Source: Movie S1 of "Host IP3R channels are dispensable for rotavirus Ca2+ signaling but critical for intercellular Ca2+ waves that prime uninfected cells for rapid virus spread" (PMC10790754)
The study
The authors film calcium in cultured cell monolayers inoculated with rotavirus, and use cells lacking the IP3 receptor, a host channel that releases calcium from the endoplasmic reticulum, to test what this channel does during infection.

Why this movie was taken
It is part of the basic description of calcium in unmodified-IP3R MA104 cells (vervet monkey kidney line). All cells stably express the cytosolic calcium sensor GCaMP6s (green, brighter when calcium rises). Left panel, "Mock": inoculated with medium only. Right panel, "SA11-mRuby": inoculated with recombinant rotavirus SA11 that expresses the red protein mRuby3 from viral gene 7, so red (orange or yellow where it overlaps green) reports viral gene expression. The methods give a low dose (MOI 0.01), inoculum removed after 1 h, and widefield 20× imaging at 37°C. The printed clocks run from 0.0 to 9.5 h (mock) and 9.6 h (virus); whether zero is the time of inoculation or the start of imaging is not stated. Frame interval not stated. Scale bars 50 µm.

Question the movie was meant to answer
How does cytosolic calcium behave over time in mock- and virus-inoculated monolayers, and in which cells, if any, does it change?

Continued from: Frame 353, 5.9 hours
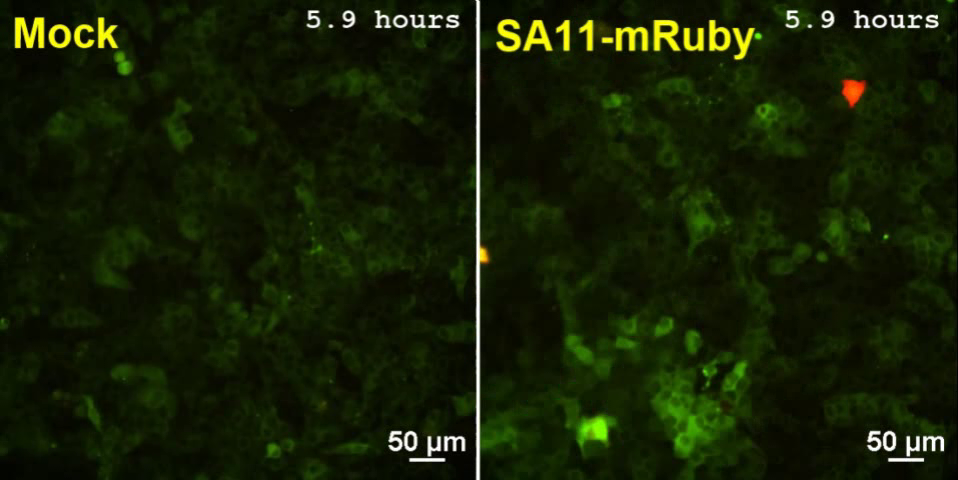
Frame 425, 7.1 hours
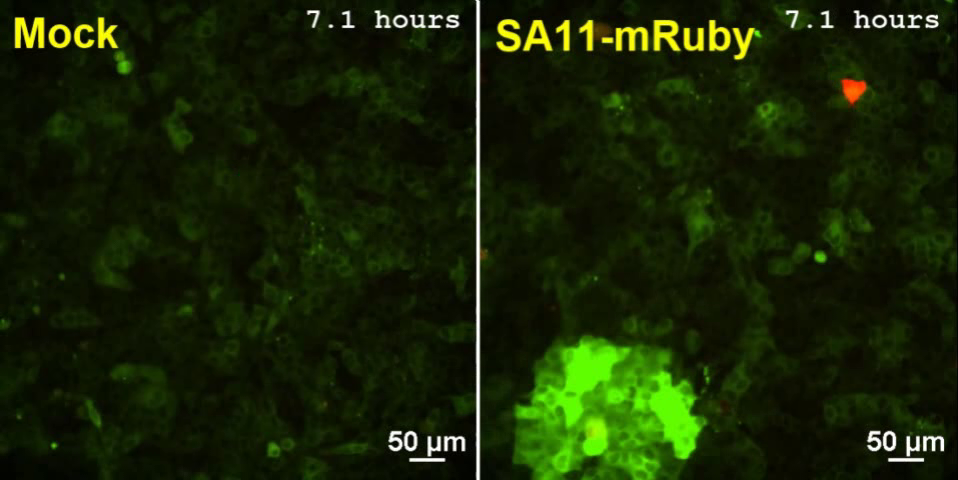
The upper and lower infected cells keep driving waves, while the edge source stops. Its mRuby dims soon after its last, widest wave and then vanishes within a single minute at about 6.05 h, leaving only a faint trace, while the monolayer around it does not shift. Such an abrupt loss fits rupture or detachment better than recovery, since earlier calcium falls spared mRuby; a sudden move out of view remains possible.

The lower source fires more than a dozen waves, up to about 345 µm wide at 6.1 h and 330 µm at 7.0 h, often as rings that outlast a dim core, as expected if central cells recover first. Its GCaMP6s signal falls less completely between them than before. The upper source drives a patch up to 280 µm wide at 6.1 h, one of about 190 µm at 6.3 h, and about 160 µm at 6.6-6.7 h, consistent with variable messenger release.

Mock now fires at least six bursts between 6.1 and 7.0 h, mostly 85-120 µm wide and one at least 175 µm long. None clearly repeats at one site, and each is gone within a minute or two, so isolated bursts do not require infection; repeated large waves from fixed sites remain specific to the inoculated monolayer. A faint reddish patch at its top edge may be newly infected.

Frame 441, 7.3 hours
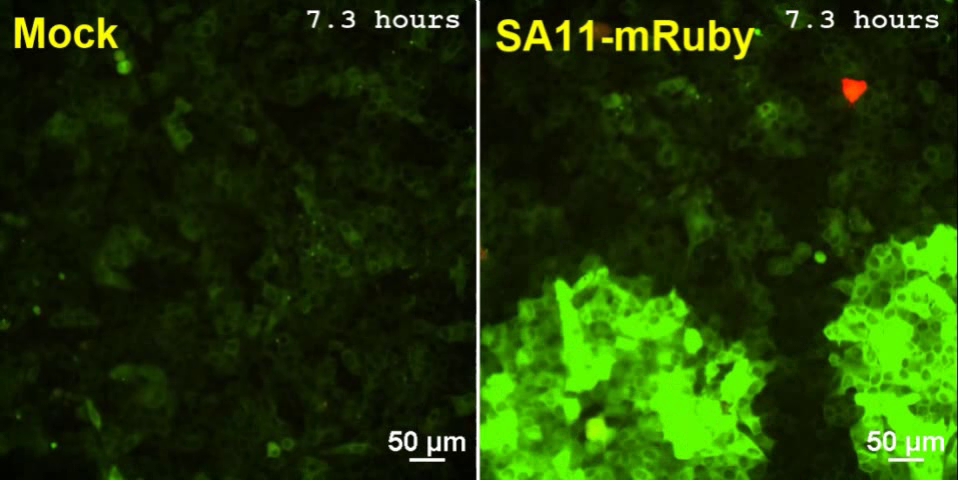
The lower infected cell has entered a fast-firing phase, recruiting its largest visible territory yet. Its neighbours respond almost every minute or two, about ten times in 0.25 h, from a few touching cells to discs 300-350 µm wide, and fall close to baseline between several of them. One response at about 7.15 h shows a dim core inside a brighter outer ring, as in a late wave, and the core then lights again, so those neighbours recover quickly enough to respond repeatedly. By 7.3 h cells up to about 240 µm away are lit, well beyond the response just before; this is either that wave still spreading or a stronger pulse.

From about 7.2 h the source no longer returns to low GCaMP6s, staying bright even while its neighbours are at baseline. Sustained NSP4-driven leak and calcium entry could produce this and favour frequent ADP release.

A source probably beyond the opposite edge fires again at 7.2 h, reaching about 150 µm into view, and at 7.3 h, reaching about 190 µm. Cells in the roughly 70 µm gap stay dim, so the waves remain separate. The upper source shows strong mRuby but no calcium rise, so viral gene expression level alone does not set firing. A small group also flashes at the top edge; mock shows one small flicker.

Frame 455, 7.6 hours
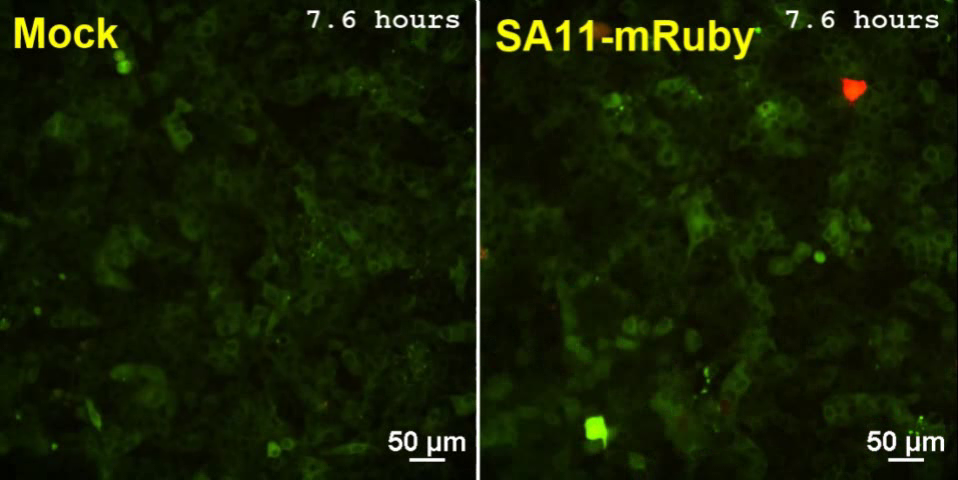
The lower infected cell now holds its calcium high between waves, while neighbours without detectable mRuby still recover fully. Its GCaMP6s signal stays raised throughout, even at 7.5 and 7.6 h when surrounding cells are at baseline. That favours a sustained NSP4-driven leak and calcium entry in this cell, with separate pulses of released messenger, probably ADP, driving its neighbours. A raised source therefore does not by itself mean neighbours are responding.

The 7.3 h wave breaks into a patchy ring, a disc about 320 µm wide follows, and at 7.4 h another wave spreads about 230 µm from the source, some 450 µm wide, before it too breaks into a ring around a dim core. Following full recovery, another wave at 7.5 h reaches roughly 220-240 µm, so repeated firing has not exhausted the neighbours' ER stores.

The opposite patch shrinks, then expands to about 225 µm and ends within 7.4 h. A faint reddish cell near the lower wave's border may be newly expressing mRuby. The upper source recruits no one; mock shows one weak single-cell rise at 7.4 h.

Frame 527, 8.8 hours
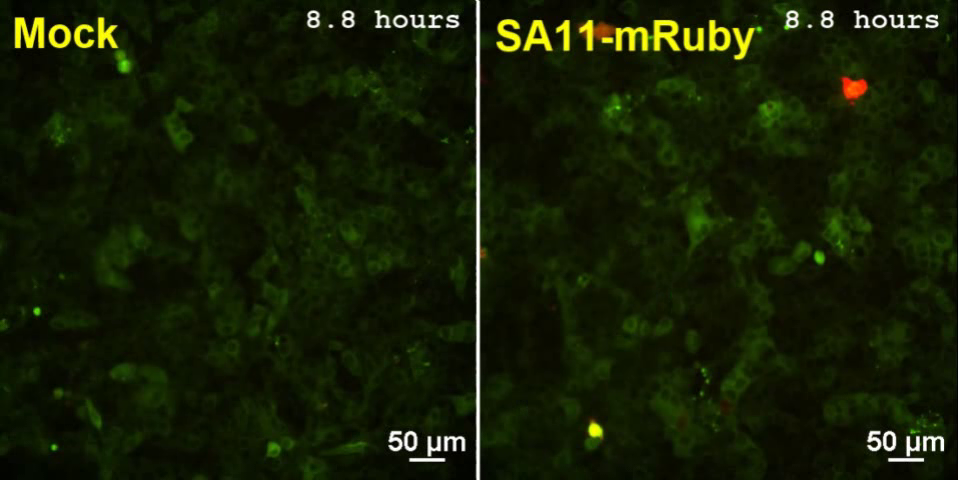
The lower infected cell appears to be moving from large pulsed waves into late infection: its calcium stays high while it shrinks and, after 7.9 h, recruits fewer neighbours. Its GCaMP6s signal is raised throughout, and its mRuby grows more prominent as it contracts from about 35 to 22 µm across. Sustained NSP4-driven leak and calcium entry, with cytopathic rounding, would fit, though contraction also concentrates both proteins; mRuby retention argues against rupture so far. Its neighbours light up over 220-300 µm at 7.6-7.7 h and again at 7.9 h, then only as patches up to about 150 µm, most often a few touching cells. Dwindling ADP release or desensitised purinergic receptors could explain this.

The upper source, silent since about 7.1 h, drives a wave about 200 µm wide at 7.7 h, returns to low calcium, and shows a small rise with almost no neighbours at 8.2 h. It keeps strong mRuby and becomes slightly indented.

Separate patches about 100-170 µm wide flash at 8.0, 8.2 and 8.6 h without clearly central mRuby, and a wave some 300 µm wide crosses the lower edge at 8.0 h. Mock fires bursts too, about 90 µm wide at 7.9 h and about 160 µm at 8.7 h, each gone within a minute or two.

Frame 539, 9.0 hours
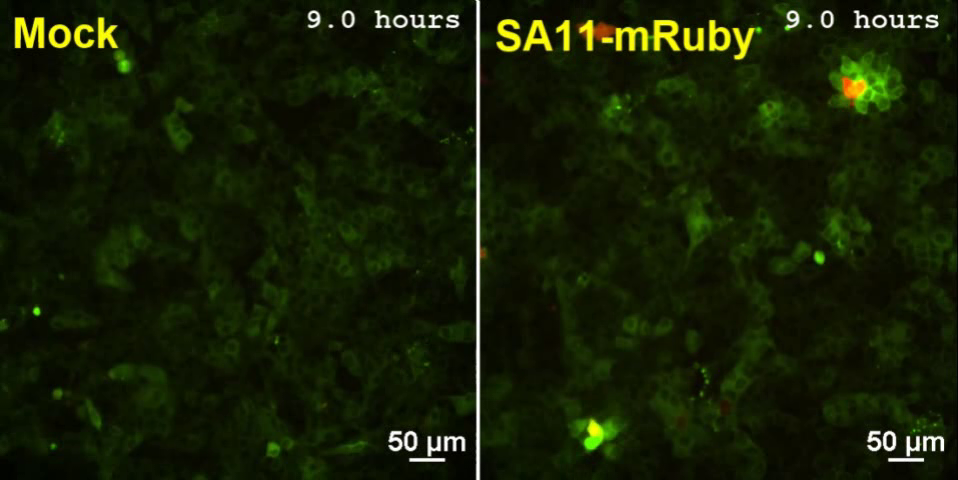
Infected cells are still starting waves late in the movie, and a new source has probably joined them. At 8.8 h the upper source lights a patch about 200 µm wide that is gone a minute later, and at 8.9 h cells without detectable mRuby light up around the reddish cell at the top edge in a patch about 170-200 µm wide. They are back at baseline in the next view, as expected for one brief messenger pulse. That centring supports my earlier suspicion that this cell was newly infected, although a smaller patch nearby flashed just before without visible mRuby of its own.

By 9.0 h the upper source recruits neighbours again, up to about 75 µm away, mostly on one side. Its own GCaMP6s signal appears raised, though overlying neighbours could contribute. It had returned to low calcium after 8.8 h, so strong mRuby still does not mean steady calcium. The small patch may be a weak release of messenger, probably ADP, or a wave caught early.

The shrunken lower source stays raised and re-excites only a few touching cells, so it can still signal, but its reach remains short. Single cells or very small groups flash in both monolayers, including mock at 8.9 h, so these do not require infection.

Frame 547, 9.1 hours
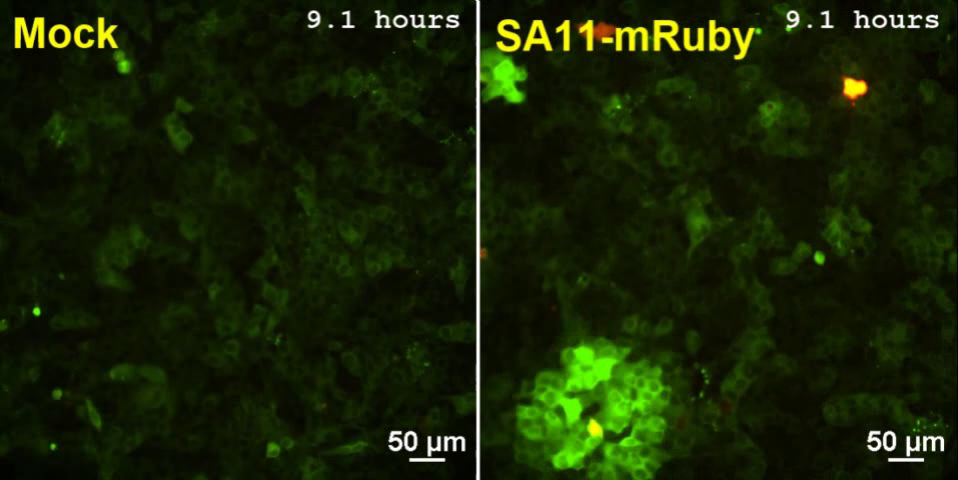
The upper infected cell launches the largest wave yet, within a minute of the small patch at 9.0 h, which was therefore probably its start. Cells without detectable mRuby light up to about 160 µm, partly dim at much the same radius a minute later, then light again to about 235 µm and finally about 300 µm. The partial dimming between the steps suggests at least two messenger pulses, probably of ADP, in quick succession, so the successive borders do not give the speed of one front. Neighbours recover within about two minutes, patchily, but the source stays bright in GCaMP6s and mRuby. It may be entering the sustained calcium rise seen in the lower source, as NSP4 leak and calcium entry would produce.

The lower source, also raised throughout, first recruits almost no one, then drives a disc that widens from about 200 to 245 µm as its core dims. This corrects my suggestion of lasting decline at 8.8 h: the shrunken cell can still release messenger, and its neighbours remain responsive.

Patches without visible mRuby flash at both side edges of the inoculated monolayer at 9.1 h; mock shows no burst.

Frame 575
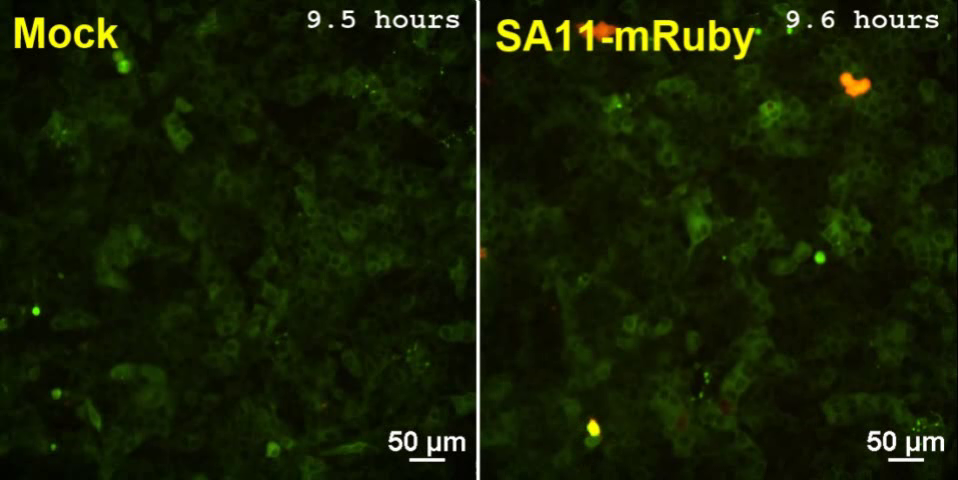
The monolayer ends quiet between waves, and the two strongly mRuby-positive cells both still hold raised calcium. The lower source stays high in GCaMP6s throughout. It drives repeated patches about 190-225 µm wide until 9.2 h, patchier ones at 9.3 h, then only a few touching cells, and none in the last view. Its sustained calcium, probably from NSP4 leak and entry, is therefore separable from messenger release.

The upper source's GCaMP6s signal declines slowly over half an hour but remains about three times its level before the 9.0 h wave, and it recruits no one. Earlier rises in this cell ended within minutes, so its calcium clearance has probably been outpaced by leak and entry. It becomes lobed without obvious shrinkage and retains mRuby, so it has probably not ruptured.

A wave reaching about 170 µm into view fires at the opposite edge at 9.4 h and soon ends, and a small group lights by the reddish top-edge cell at 9.3 h. Two faint reddish cells within the lower source's former wave territory show no calcium pulse of their own; they may be early infections. Mock shows one brief cluster about 60 µm wide at 9.3 h, again without infection. Neighbours without detectable mRuby have recovered to baseline in place, so waves have not visibly damaged them.

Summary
MA104 cells keep cytosolic calcium low by pumping it into the ER and out of the cell, so released calcium produces brief, reversible signals. In the inoculated monolayer, waves run from the first minutes at one field edge and from 0.8 h at an upper site, before convincing mRuby. An upper cell shows mRuby clearly by about 1.5-2 h and an edge cell by 2.1-2.5 h. A lower cell, faintly reddish from the start, becomes a source at 4.5 h. Each recruits neighbours without detectable mRuby again and again, every few minutes at its busiest, probably through released ADP acting on P2Y1 receptors (PMC7891116) and IP3-gated ER release. Neighbours recover within minutes and can respond again. The edge source's mRuby vanishes abruptly at about 6.05 h. The lower source fires almost every minute or two at 7.1-7.4 h, then holds calcium high while shrinking. A probable new source fires at 8.9 h, and the upper cell launches the widest wave, about 300 µm, at 9.0 h. By 9.6 h the neighbours are back at baseline in place, while both strongly mRuby-positive cells stay raised.

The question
The movie answers this clearly for this pair of fields. Mock cells mostly hold calcium low but are not silent: about eleven local bursts, mostly 85-160 µm wide, appear between 1.8 and 8.7 h, each gone within a minute or two and none clearly repeating at one site. The inoculated monolayer fires large, repeated waves from fixed sites; calcium changes in mRuby-positive cells and in far more neighbours without detectable mRuby, and the lit area summed over time is roughly 80 times that of mock. The 2.9 h frame shows a wave centred on an mRuby cell; 4.7 and 7.3 h show other territories, and 9.6 h shows neighbours recovered while the sources stay raised. Some sources are unmarked or out of view, and absent mRuby does not exclude early infection. This movie tests neither the channel's role nor the messenger. In companion movies of the same study, cells lacking IP3 receptors light at most about 2% of the field around mRuby cells, against 62% in unmodified cells, and added ADP lights nearly all unmodified cells but not the knockout.

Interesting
1. Waves precede clear mRuby. The upper site fires at 0.8 h with hardly any red signal, while the faintly reddish lower cell is silent as a source for more than four hours, then starts as its red signal begins to climb. Little NSP4 may suffice to trigger release, or mRuby may mature slowly. Moderately sure. Test: tag NSP4 or detect viral RNA in tracked source cells, with inactivated virus as control.

2. Source calcium, mRuby level and wave firing separate. The strongly mRuby-positive upper cell returns to low calcium between waves at 7.7, 8.8 and 9.0 h, then stays raised for half an hour without a wave; the lower cell stays raised from 7.2 h while its reach varies from nothing to about 240 µm. Messenger release may need its own trigger or store. Fairly sure of the separation, not its cause. Test: image calcium and an extracellular ADP sensor together at second-scale intervals.

3. Recently lit cells may resist a second source. At 5.8 h, far from the lower source, few cells just lit by the edge wave brighten again a minute later, whereas nearer ones do. They may be briefly refractory unless the messenger is strong. Tentative, from one pair of waves. Discs about 200 µm in radius appear within one minute (at least 3 µm per second), too fast here to tell diffusion from relay. Test: fast imaging with apyrase, flow or purinergic blockers, and paired ADP puffs.

